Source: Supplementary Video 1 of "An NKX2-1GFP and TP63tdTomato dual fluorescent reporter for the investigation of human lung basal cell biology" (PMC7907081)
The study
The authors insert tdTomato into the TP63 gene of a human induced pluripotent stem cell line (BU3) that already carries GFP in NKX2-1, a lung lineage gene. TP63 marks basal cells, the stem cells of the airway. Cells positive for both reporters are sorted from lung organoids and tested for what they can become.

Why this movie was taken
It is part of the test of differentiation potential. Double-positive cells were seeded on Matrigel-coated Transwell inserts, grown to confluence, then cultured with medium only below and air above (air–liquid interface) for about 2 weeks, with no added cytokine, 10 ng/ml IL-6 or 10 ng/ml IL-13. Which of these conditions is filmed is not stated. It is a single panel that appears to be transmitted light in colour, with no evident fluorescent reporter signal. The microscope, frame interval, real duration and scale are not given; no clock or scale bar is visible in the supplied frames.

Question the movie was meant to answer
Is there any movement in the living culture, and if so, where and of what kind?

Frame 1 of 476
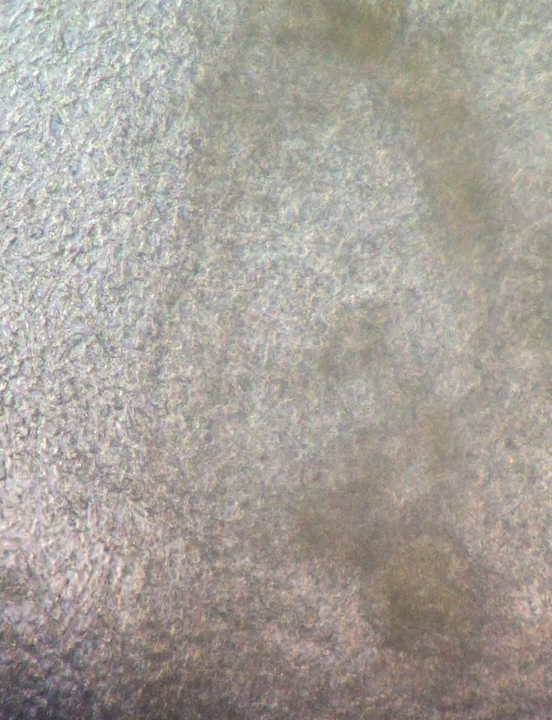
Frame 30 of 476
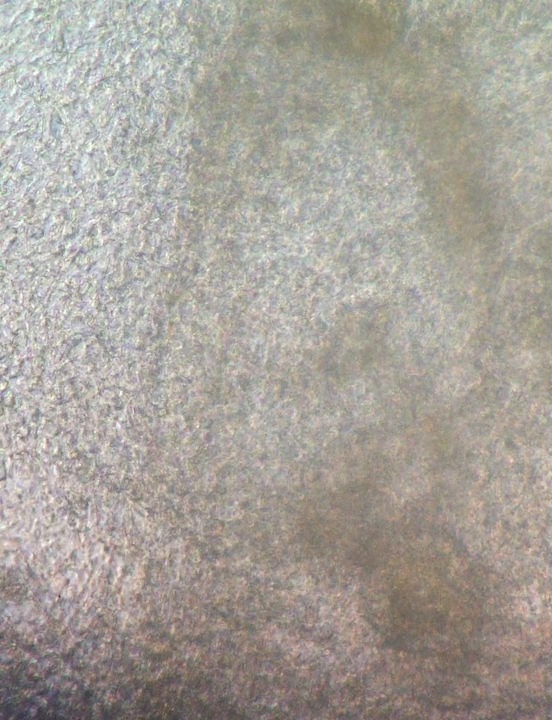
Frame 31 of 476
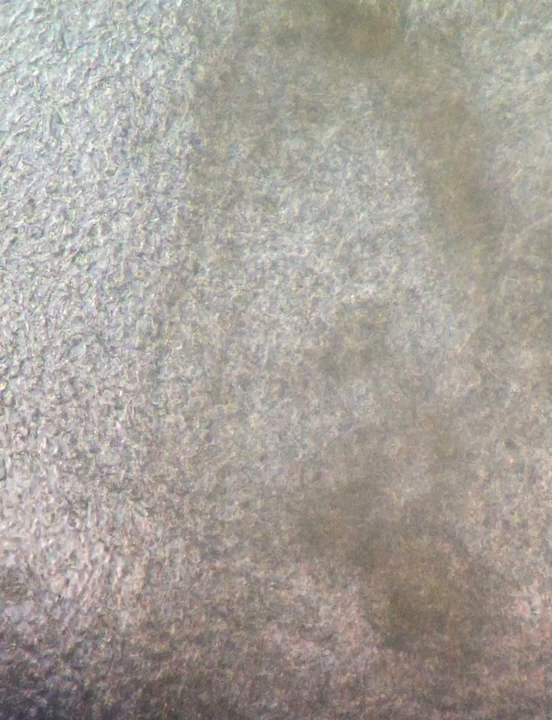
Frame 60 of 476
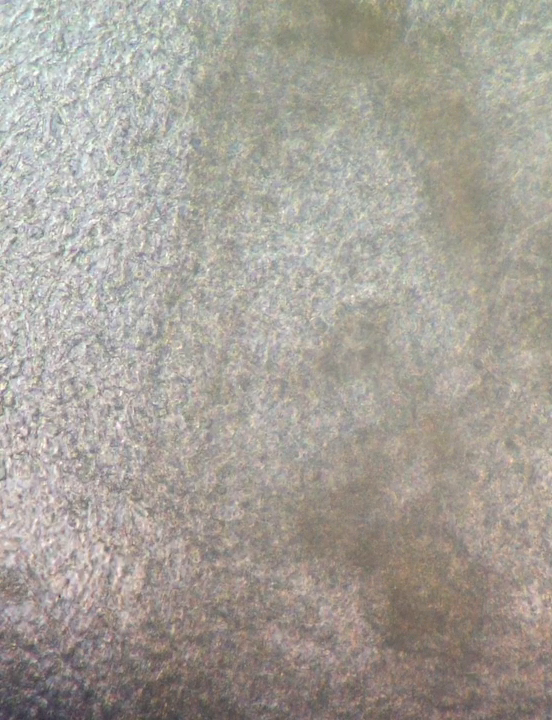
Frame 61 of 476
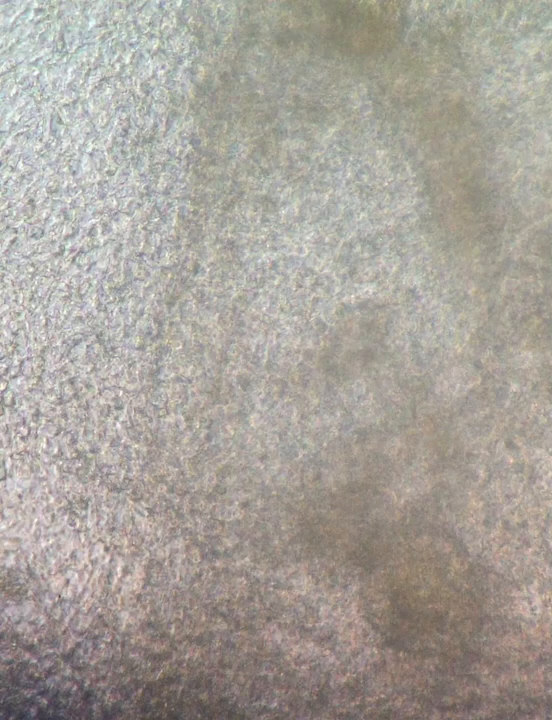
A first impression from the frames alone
One dense patch pulses rhythmically while similar dense patches stay still. Frame-by-frame notes record that this patch lightens and darkens about every four to five frames. The lower dense patches and the packed cells around it do not. The parts of the patch change together, with no travelling wave, and the motion returns at the same site after quiet spells. Multiciliated cells beat rhythmically and locally, so this is the best candidate for ciliary function in the double-positive cells' progeny. The synchrony across the patch fits a cohesive mucus or cell clump being rocked better than an exposed, coordinated ciliated surface. The clump could be rocked by cilia beneath it or by outside vibration. No cilia are resolved, and the sparse contact sheets cannot test the rhythm themselves. With an unknown frame rate, a faster beat could also be aliased to this period.

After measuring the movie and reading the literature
Pulsing airway patch may be rocked by liquid
The rhythmic patch in this lung-cell culture is real, but at least two drifting particles and two other structures up to hundreds of pixels away keep the same irregular rhythm, so the patch may well be shaken by moving liquid and is weak evidence of cilia beating on that spot.

What drives the rhythm is not tested here. There is one movie, with no fixed or cilia-arrested control, no vibration record and no frame rate.

The movie was published to show that airway cells grown from double-positive cells carry working cilia. The first reader saw one dense patch pulsing every four to five frames while similar patches stayed still.

The rhythm is real. A narrow peak at 0.24 cycles/frame stands up to tenfold above background in the patch, and none of four comparison regions shows it. It survives removal of the 30-frame compression cycle. The patch moves as one mode (69-72% of band variance, against 5-10% in controls), comes and goes in bursts and shows almost no travelling wave. It does not brighten as a whole: neighbouring spots change in antiphase, as when texture shifts to and fro, by about 1 px.

The patch is not alone. A satellite and an arc 200 px above share its rhythm (coherence 0.99 and 0.91). So do faint out-of-focus particles drifting in from the left. Particles A and C, 220-340 px away, match the patch at 0.90 and 0.88 and each other at 0.90; for A the time-shift null reaches 0.445. They share its frequency, 0.24 for A and 0.20 for C. In a systematic scan 14 of 21 object windows exceed their null: A and C throughout, B in four of eight, three weak candidates never. Motion is mainly along one axis.

Two readings remain. Moving liquid may drag loosely held material while firmly attached cells stay still; or cilia may move the liquid and hence the particles. I first argued that the particles move further than the patch. A better test does not support that: both move about 1 px. What still favours an outside drive is that amplitude does not fall with distance (the nearer particle B moves less than A, though B is poorly fitted) and that separate structures change together. Vibration or sloshing is an inference; at 30 frames/s the rhythm would be 7.2 Hz, compatible with some well geometries and with the 8 Hz measured in hiPSC airway cultures (PMC10252476). Frequency cannot decide.

Fig. 8 shows acetylated-tubulin tufts, so cilia may well be present. I put passive rocking by an outside drive at about 65%, cilia as the driver at about 28%. The claim is limited to this field: its clearest rhythm is weak evidence that this patch beats. A fixed culture on the same stage would settle it.

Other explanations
(1) Cilia in or under the patch beat and shake the liquid, so particles follow: about 20%. For: hiPSC-derived airway ALI beats at a median 8 Hz; the paper stains AcTUB-positive cells; patch displacement of about 1 px is as large as the particles'; patch signal is the strongest in the field. Against: no fall-off with distance among particles (weak), and frequency and burst changes appear in separate structures at once.
(2) Cilia elsewhere or out of view drive a shared liquid or mucus film: about 8%. For: lockstep across the field. Against: particles drift past while the patch stays put, so it is not one raft.
(3) Rigid stage or camera vibration as the whole cause: about 4%. The sheet moves only 0.004-0.009 px in band, and the shift fit sees rigid jerks when they occur (R2 up to 0.95). Small stage vibration may still drive the liquid.
(4) Codec, duplicate frame or noise: under 3%. Key-frame part removed; time-shift and empty-window nulls fail; red and blue channels agree, 0.89 and 0.87.
(5) Aliasing of a faster rhythm cannot be excluded (no frame rate); it changes the frequency, not the lockstep.

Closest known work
NEAREST: PMC10252476 (passages opened): hiPSC-derived airway ALI, median beat 8 Hz, about 140 frames/s, 40x, heat maps. Same cell type and similar inferred frequency; it resolves beating, this movie does not.
PMC7907081 (source, opened): calls this movie ciliary movement; no analysis.
PMC10394421 (passages opened): FFT maps of beating in iPSC and primary ALI, down to single patches; warns about debris and defocus. The passages read do not test shared rocking of liquid.
PMC13672628 (passages opened): mucus surface follows underlying cilia; coordination strong over about one wavelength only. Here separate objects hundreds of pixels apart move together.
PMC9940908 (passages opened): frequency patches and only local synchrony in zebrafish.
PMC5799192 (passages opened): ciliary domains and steady mucus swirls, CBF 18.3 Hz.
PMC11554259 (passages opened): similar hPSC ALI cultures; no beating measurement in the passages returned.
LEFT AS NEW: only the caution that in this one movie the visible rhythm is shared by remote particles. Two searches for vibration or sloshing mistaken for beating found no direct match.

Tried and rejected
Compression flicker: removed, peak persists. A second beating site at x 60-110, y 330-370: it was drifting particle A passing. Rigid shift of the mean patch image: R2 about 0.001 overall, 0.56 at best locally. Travelling wave: small lag only. First stage-jitter test failed numerically (sheet jitter of about 100 px is meaningless); redone on raw frames. 'Particles move more than the patch': withdrawn after the second-harmonic estimate. That estimate is itself rough: no calibration on a known displacement, and the arc's second harmonic is at null, so its 0.43 px is not used. Particle B: poor fit (R2 0.20); locked in 4 of 8 windows only. Three weak drifting candidates are not locked. Particle phase relative to the patch drifts from about -2.5 to -1.8 rad, to -1.3 rad in one weak B window, unexplained.

